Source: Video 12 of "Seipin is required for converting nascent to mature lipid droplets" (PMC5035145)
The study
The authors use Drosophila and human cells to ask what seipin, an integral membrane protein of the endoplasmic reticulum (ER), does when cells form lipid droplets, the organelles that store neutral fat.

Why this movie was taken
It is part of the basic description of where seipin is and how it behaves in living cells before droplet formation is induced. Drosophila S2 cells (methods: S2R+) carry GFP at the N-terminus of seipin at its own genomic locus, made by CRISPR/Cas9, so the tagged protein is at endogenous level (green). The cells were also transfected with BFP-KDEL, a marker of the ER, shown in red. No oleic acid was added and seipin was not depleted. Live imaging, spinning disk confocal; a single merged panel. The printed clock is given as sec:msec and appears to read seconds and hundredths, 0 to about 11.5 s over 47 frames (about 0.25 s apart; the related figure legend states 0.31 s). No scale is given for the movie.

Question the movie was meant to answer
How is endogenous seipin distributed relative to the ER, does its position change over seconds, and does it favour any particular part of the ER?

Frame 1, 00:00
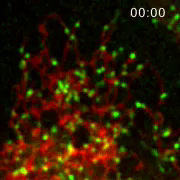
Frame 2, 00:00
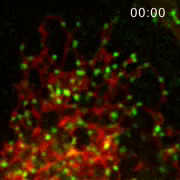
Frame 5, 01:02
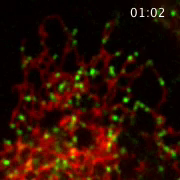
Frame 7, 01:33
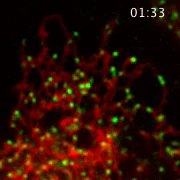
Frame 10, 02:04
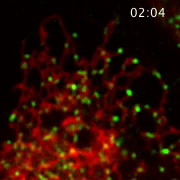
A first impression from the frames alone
The most stationary seipin foci sit where BFP-KDEL is weak and look rounder and broader than mobile foci. Seen: at least two foci keep to a small area through nearly the whole movie, and both lie over little BFP-KDEL with a soft, round outline, whereas mobile foci are mostly on visible tubules. The notes report confinement but not that it goes with poor ER signal. Established: in other cells seipin can be held at ER-droplet contacts. Inference: these could be seipin at small unlabelled droplets or other organelle contacts, seipin just above or below the focal plane, or GFP or autofluorescent material outside the ER such as in a lysosome. These alternatives have very different meanings.

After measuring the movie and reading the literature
A few seipin spots stay put, mixed looks
In one cell, 3 seipin spots were followed in place through almost the whole clip, and slow spots tended to be a little rounder than mobile ones, but only 1 of the 10 slowest well-followed spots was also both broader and in a weak-ER place, so these traits do not define a class.

What decides the meaning of these spots, a lipid dye, a lysosome marker, a z-stack or untagged cells, is not available, and no other movie pairs tagged seipin with an ER marker. So the cause is untested. What can be tested is whether stationary seipin foci look different, in one cell.

Some foci stay put. Of four tracks lasting 40 or more frames, three are slow: (163,168), (111,116) and (10,143), with median steps of 0.6 to 1.0 px against a mean step of 1.9 px in tracks of 8 or more frames. Their positions are occupied in 98%, 79% and 98% of frames; the cell median is 9%. The second drifts about 5 px.

Their appearance is mixed. The first is round with a weak-ER surround, but narrow. The second is broad with a weak-ER surround, but of average roundness. The third has neither the width nor the weak surround. A fourth, at (124,152), is broad, round and in weak ER, as described; it is also dim and gone by about frame 28, so it may be out of focus. All three traits coincide in 1 of the 10 slowest of 30 longer tracks, against 0 of 20, and in 2 of the 27 slowest of 131 tracks, against 2 of 104.

As a group the slowest fifth match the rest in width (p = 0.96) and surrounding ER (p = 0.89). The test found a planted 15% widening and a 40% fall in surrounding red, but not a 15% fall. Several results go the other way. Slow tracks are rounder (17 of 27 against 37 of 104, p = 0.02) and more often both broad and round (7 of 27 against 8 of 104, p = 0.01), though the second is not seen in longer tracks. Among 30 longer tracks, slower ones have less red (p = 0.009); in sparse ER the trend is not significant with 12 tracks. None is corrected for multiple tests. Motion smear could make moving spots look elongated (inference).

The source paper says foci without oleic acid move along the ER without domain preference. Figure 6B nonetheless plots one slow outlier of 24, without comment, and droplet-associated seipin slows after oleic acid. A review describes stable seipin foci at droplet contacts in several organisms. A few slow foci are therefore ordinary; a distinct broad, round, ER-poor class is not established here, and a modest link of slowness with roundness or weak ER is not excluded.

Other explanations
1) Held at unlabelled droplets or other contacts (about 20% for at least one focus). For: in this paper droplet-associated seipin slows to 0.52 v 0.89 um/s; A and B move at about 0.26 and 0.29 um/s, using a pixel size and interval estimated from the figures. Against or missing: no lipid label, no oleic acid; red is raised, not dark, at A and B.
2) Out of focus (about 15% as the explanation of the broad foci; most plausible for E). For: E is broad (1.24x) and dim (0.75x), and disappears by about frame 28; B is 1.18x broad. Against: A and C are narrower than matched spots, and B is bright (1.59x). No z-stack.
3) Autofluorescence or GFP outside the ER (about 5%). For: A keeps 0.83 and C 0.79 of early amplitude v 0.60 for the brightest 40 spots. Against: B falls to 0.51, E fades to 47 from 132, and A starts dim, peaks and falls. No untagged control.
4) Compression or linking artefact for the foci themselves: unlikely for A, B and C, which are visible in the raw frames; codec blocks do limit the red values.

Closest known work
Nearest: PMC5035145 (source, opened). Same: endogenous GFP-seipin in S2 cells; slower foci on droplets after oleic acid; 1 slow outlier of 24 without oleic acid. Left as new: only the per-focus comparison of mobility with spot shape and ER level, which gives no clear class. PMC9935593 (opened): review; many seipin foci localise stably to ER-droplet contacts in yeast, Drosophila, C. elegans and human cells; partially immobilised complexes precede droplet markers; seipin at ER-mitochondria contacts. It does not relate immobility to weak ER marker in the passages read. PMC7857593 (opened): single seipin foci on nearly all droplets in human cells; same limit. PMC7615794, PMC11484260, PMC6602954: not opened, search summaries only.

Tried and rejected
Per-focus same-frame percentiles; rank correlations with and without nearest-neighbour distance; sparse ER only; occupancy without linking; planted effects, and added blur raising A from 1.51 to 1.87 px; bleaching per focus; joint-trait counts. My first report said slow foci were no rounder; a check shows they are somewhat rounder, and it had left out focus E, which fits the reader's description. Duplicate frames rejected: consecutive frames always differ. The printed clock rolls over as in base 60, so speeds are approximate.

